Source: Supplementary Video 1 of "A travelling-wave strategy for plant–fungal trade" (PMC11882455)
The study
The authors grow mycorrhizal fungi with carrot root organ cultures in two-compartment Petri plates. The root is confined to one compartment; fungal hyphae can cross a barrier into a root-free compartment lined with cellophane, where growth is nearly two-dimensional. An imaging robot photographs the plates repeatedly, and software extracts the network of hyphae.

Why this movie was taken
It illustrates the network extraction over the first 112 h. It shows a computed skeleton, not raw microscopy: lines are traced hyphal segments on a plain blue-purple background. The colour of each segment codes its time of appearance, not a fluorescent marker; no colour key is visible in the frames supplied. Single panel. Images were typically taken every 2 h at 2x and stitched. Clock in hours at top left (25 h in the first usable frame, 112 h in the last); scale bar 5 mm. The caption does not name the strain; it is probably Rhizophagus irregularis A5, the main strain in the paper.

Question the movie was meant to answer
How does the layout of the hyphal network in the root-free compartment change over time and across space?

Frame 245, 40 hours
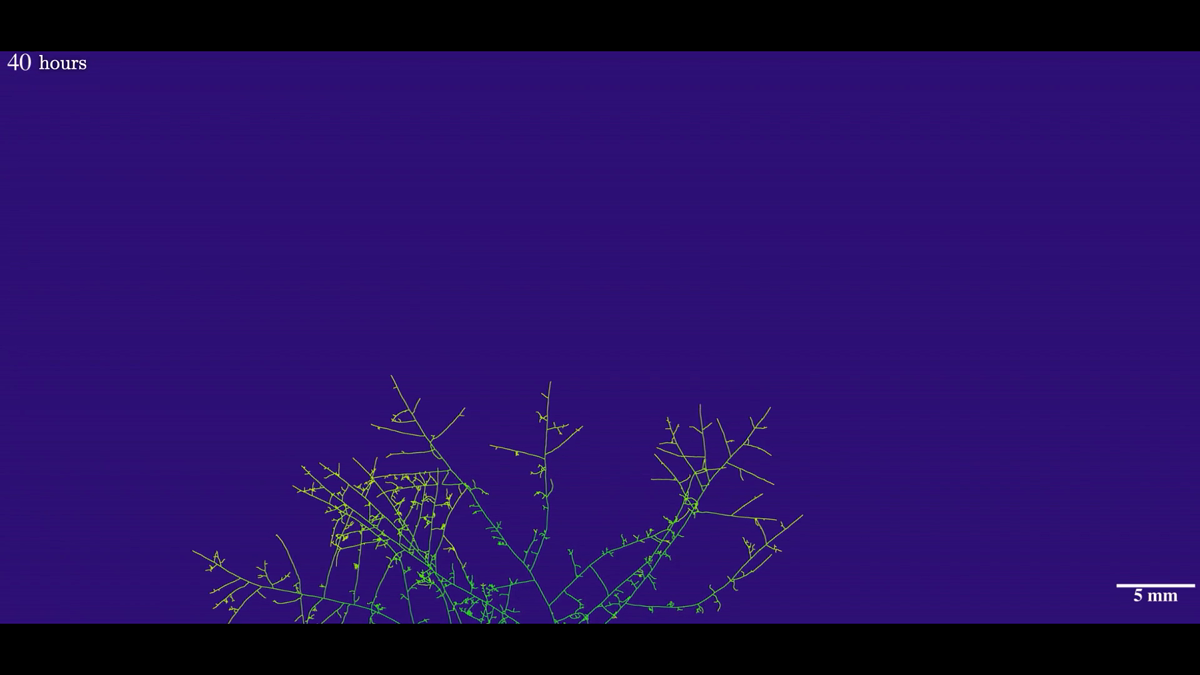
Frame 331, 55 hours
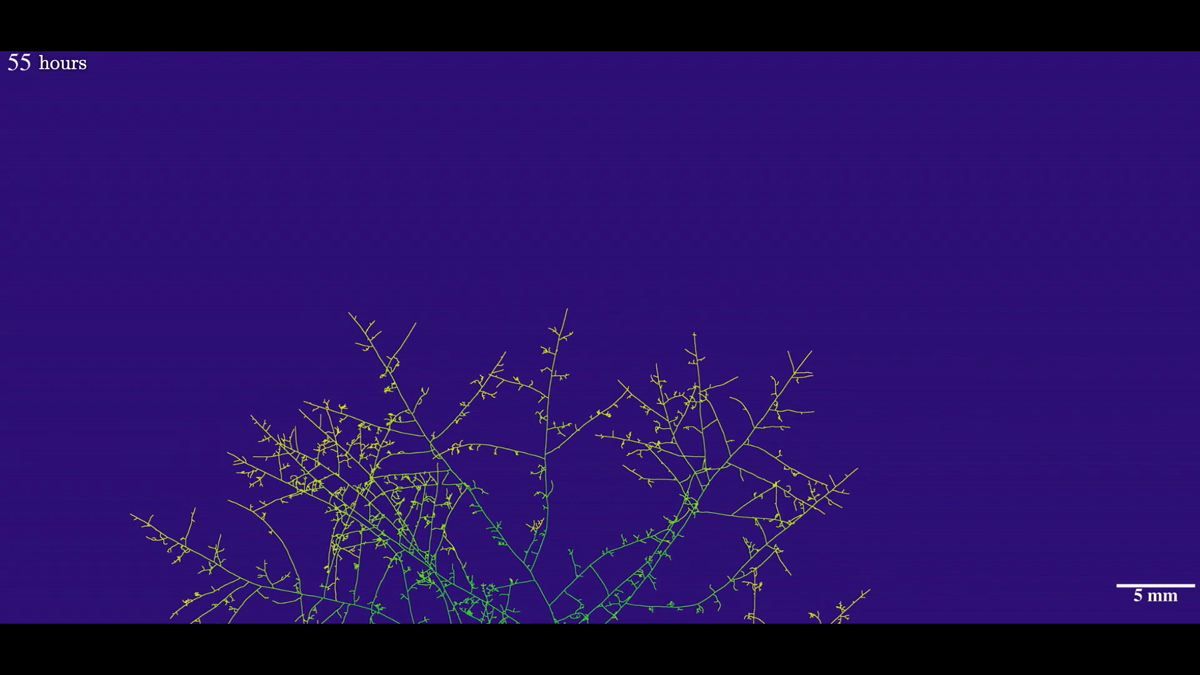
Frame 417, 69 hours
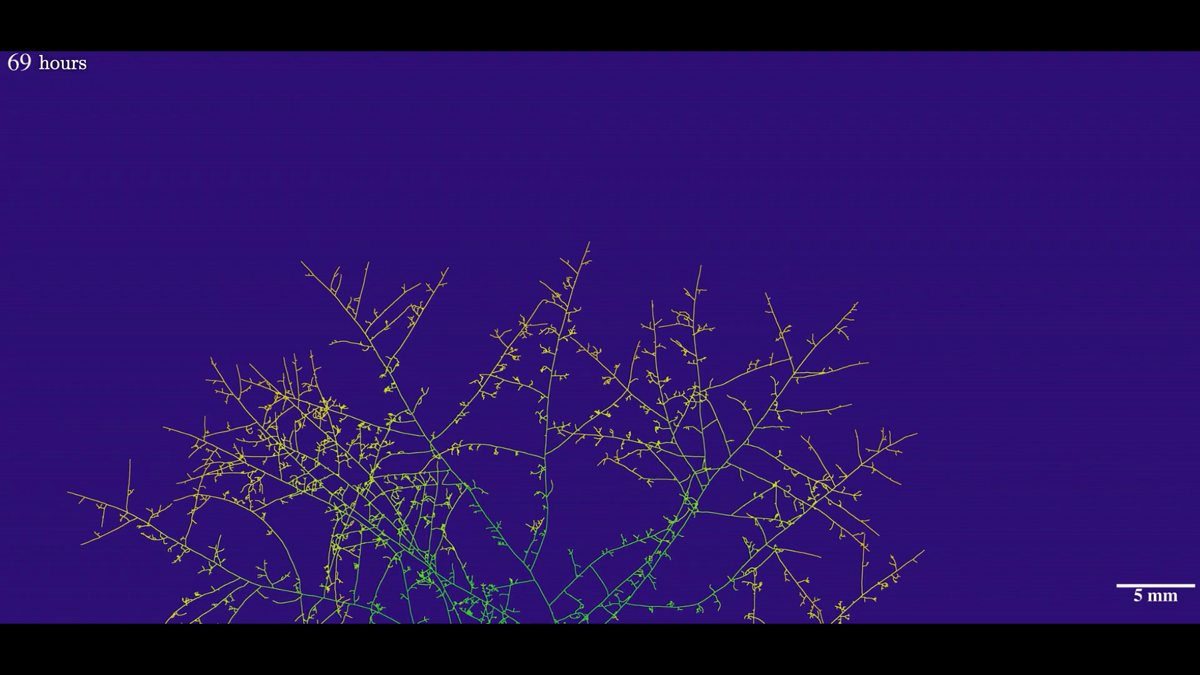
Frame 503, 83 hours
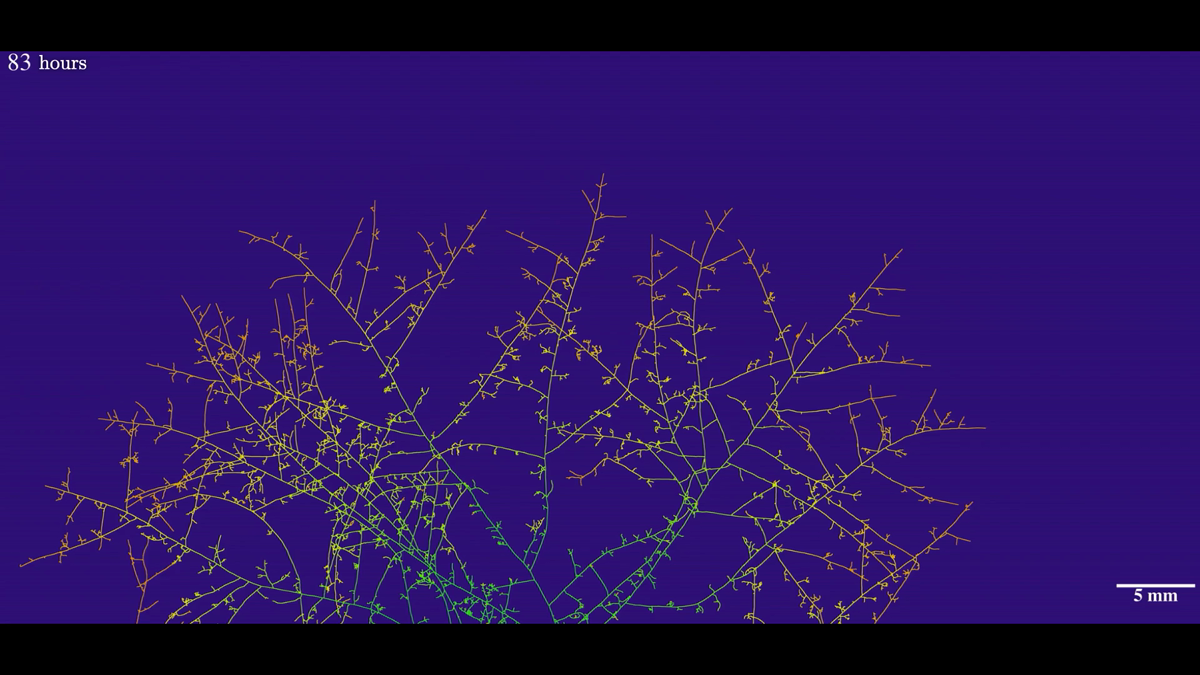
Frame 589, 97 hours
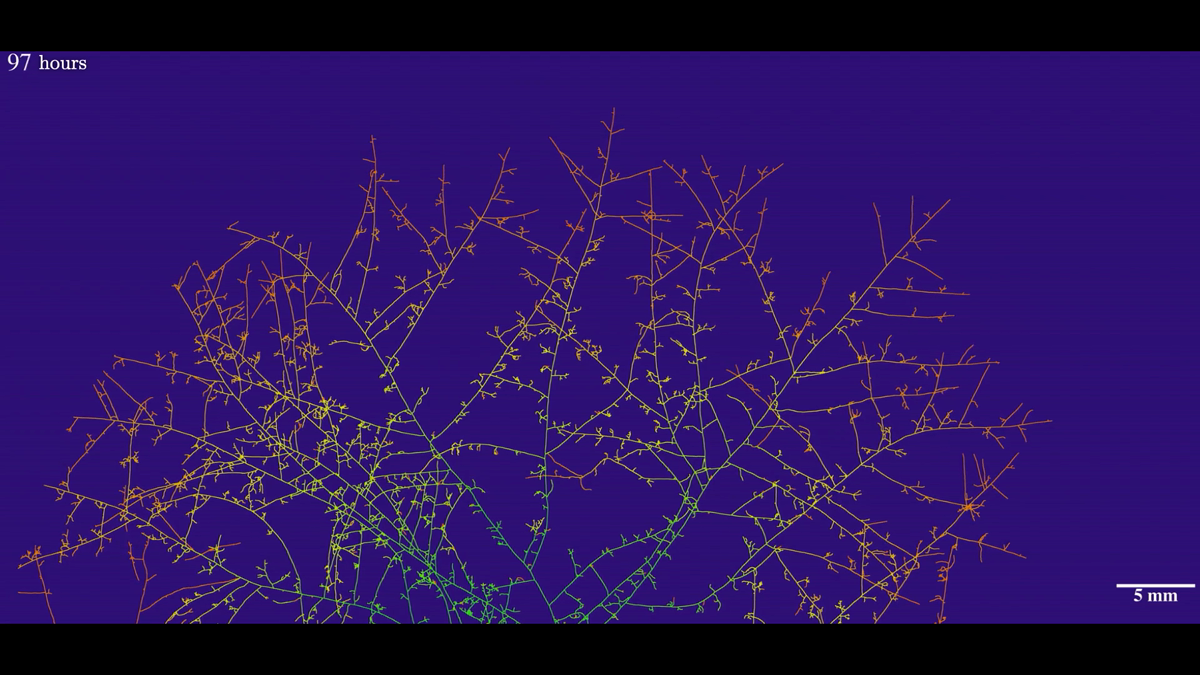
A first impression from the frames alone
Hyphal density levels off behind a constant-speed front although gaps remain open. My notes put density at roughly 1.0 to 1.3 mm per square mm once the front has passed. It then changes little, although host supply still supports about 0.3 mm/h at the margin. Zones colonized at different times end up similar. This looks like a self-limited travelling wave: tips multiply at the front and net tip production nearly ceases behind it. A plateau without full occupation suggests active limitation, perhaps density-dependent branch suppression, tip loss by fusion, or local phosphate depletion. The travelling-wave reading is inference and may be close to what the study itself concludes.

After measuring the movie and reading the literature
Fungal network stops thickening behind its steady front
As this root-partner fungus spreads at a steady 0.3 mm per hour, the ground behind the edge mostly fills with threads for about a day and then gains little, leaving gaps; this is the main result the source paper already reports.

The observation is real in this plate. The upper margin advances at 0.30 mm/h from 25 to 105 h. Five of five cohorts of ground reached before 65 h fill along similar curves and flatten at 1.28-1.43 mm of hypha per mm2. Most filling takes about a day: 130 of 156 blocks of 2.5 mm reach 90% of their 40-h density within 24 h of the front. New length falls from 62 um/mm2/h just behind the front to about 3 or less from 36 h, and new growing ends fall with it. Gaps stay open: 7% of ground colonised by 60 h is still over 1 mm from any hypha at 111 h.

Some measurements go the other way. Density keeps creeping up, by 5-16% after the first day, most in the oldest ground. Twenty-six of 156 blocks fill late. Patches differ several-fold, so 'zones end up similar' holds for cohort averages and not for single patches. Ground reached after 80 h had not saturated when the movie ended.

A tracing artefact is unlikely: the curve survives three thresholds and late branches are drawn. A crude dark-line measure levels off in the three Video 7 plates that keep changing; the fourth is frozen footage and does not count. Video 4 shows the same plateau and tip pulse but may be this same plate.

The first reader's interpretation is the paper's headline. The abstract names self-regulating travelling waves with density regulated by fusion. Fig. 2 plots the plateau, tip pulse and speed, and Extended Data 1, 3 and 4 repeat it in other plates, a second strain and a second species, with fitted plateaus that often decline outward. Carbon, root genotype, host-free growth and collisions were tested there. Fusion alone over-predicts the plateau; the supplement adds stopping and weaker branching at high density, and mentions a secreted or depleted cue.

What the skeleton cannot show is the cause. I saw growth stop; fusion, phosphate and carbon are untested here. Phosphate is the strongest open rival, although its measured depletion at 3 days is modest, and I found no experiment varying it.

The patchiness is the only thing I did not find reported. I simulated tips that only branch and fuse locally; the results bracket the movie and do not discriminate. It is no challenge to the published mechanism.

Verdict: confirmed, correctly interpreted, already the central result of the source paper; low interest as a lead.

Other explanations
1. Tracing misses fine late branches: 5% as main cause. Seen against: late side branches and runners in old ground are drawn; 3 of 3 thresholds keep the curve; 3 of 3 live raw plates in Video 7 level off by a crude proxy, not validated for very dense ground. For: the paper says uneven light affects detection in R. aggregatum, and crowded branches merge here. Decisive test, raw images of this plate, was not available.

2. Local phosphate depletion: 15% as main cause; a contribution is possible. For: phosphate falls behind the front, and the supplement suggests a cue 'secreted or depleted by hyphal filaments'. Against: depletion is modest at 3 days and near-complete only at 9 days, against about a day for most filling; inference. Needed test, varying phosphate and measuring the plateau, cannot be run here and was not seen in what I read.

3. Fixed growth window or tip ageing: 10%. For: blocks stop at very different densities; filling time does not depend on final density (rho -0.01, p 0.92 at 2.5 mm; -0.24, p 0.10 at 4 mm). Against: toy local-fusion simulations also leave lasting patchiness.

4. Host carbon limit: below 5%. The margin keeps its speed; doubled carbon and root genotype show no substantial effect in the paper.

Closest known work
Nearest, opened: PMC11882455 (the source): same finding and observables, plus tracked tips, fusion rates, replicates and three strains. Left as new: only the block-scale patchiness in one plate, which ordinary fusion may explain. 

PMC12712441 (opened, passages): 2025 review restating wave-like expansion with regulated local density, citing the source. 

PMC7035296 (opened, passages): Podospora anserina, whole-network branching and fusion rates; branching exceeds fusion about 8-fold and growth is exponential; no low plateau in the passages read. 

PMC5610190 (not opened; abstract opening only): branching and annihilating random walks in organs, the general model class. 

PMC10256724 (not opened; abstract opening only): salivary gland, where local annihilation struggles to explain large-scale organisation.

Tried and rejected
Gaps are merely late-filling: they shrink slowly but persist to 111 h. Tracing threshold makes the plateau: 3 of 3 thresholds keep it. Sparse blocks catch up: not at 2.5 mm, weak at 4 mm. Filling time depends on final density: no clear dependence. Block pattern excludes fusion: not shown (8 toy runs, no short absorbing branches, plateaus 0.9-2.1). All 4 Video 7 plates repeat it: withdrawn for one, which freezes. 'Residual rise of 5-8%' in my first draft: replaced by 5-16%. A first block script failed and was rerun. Whole-hull density rises 0.80 to 1.14, mixing front and interior.

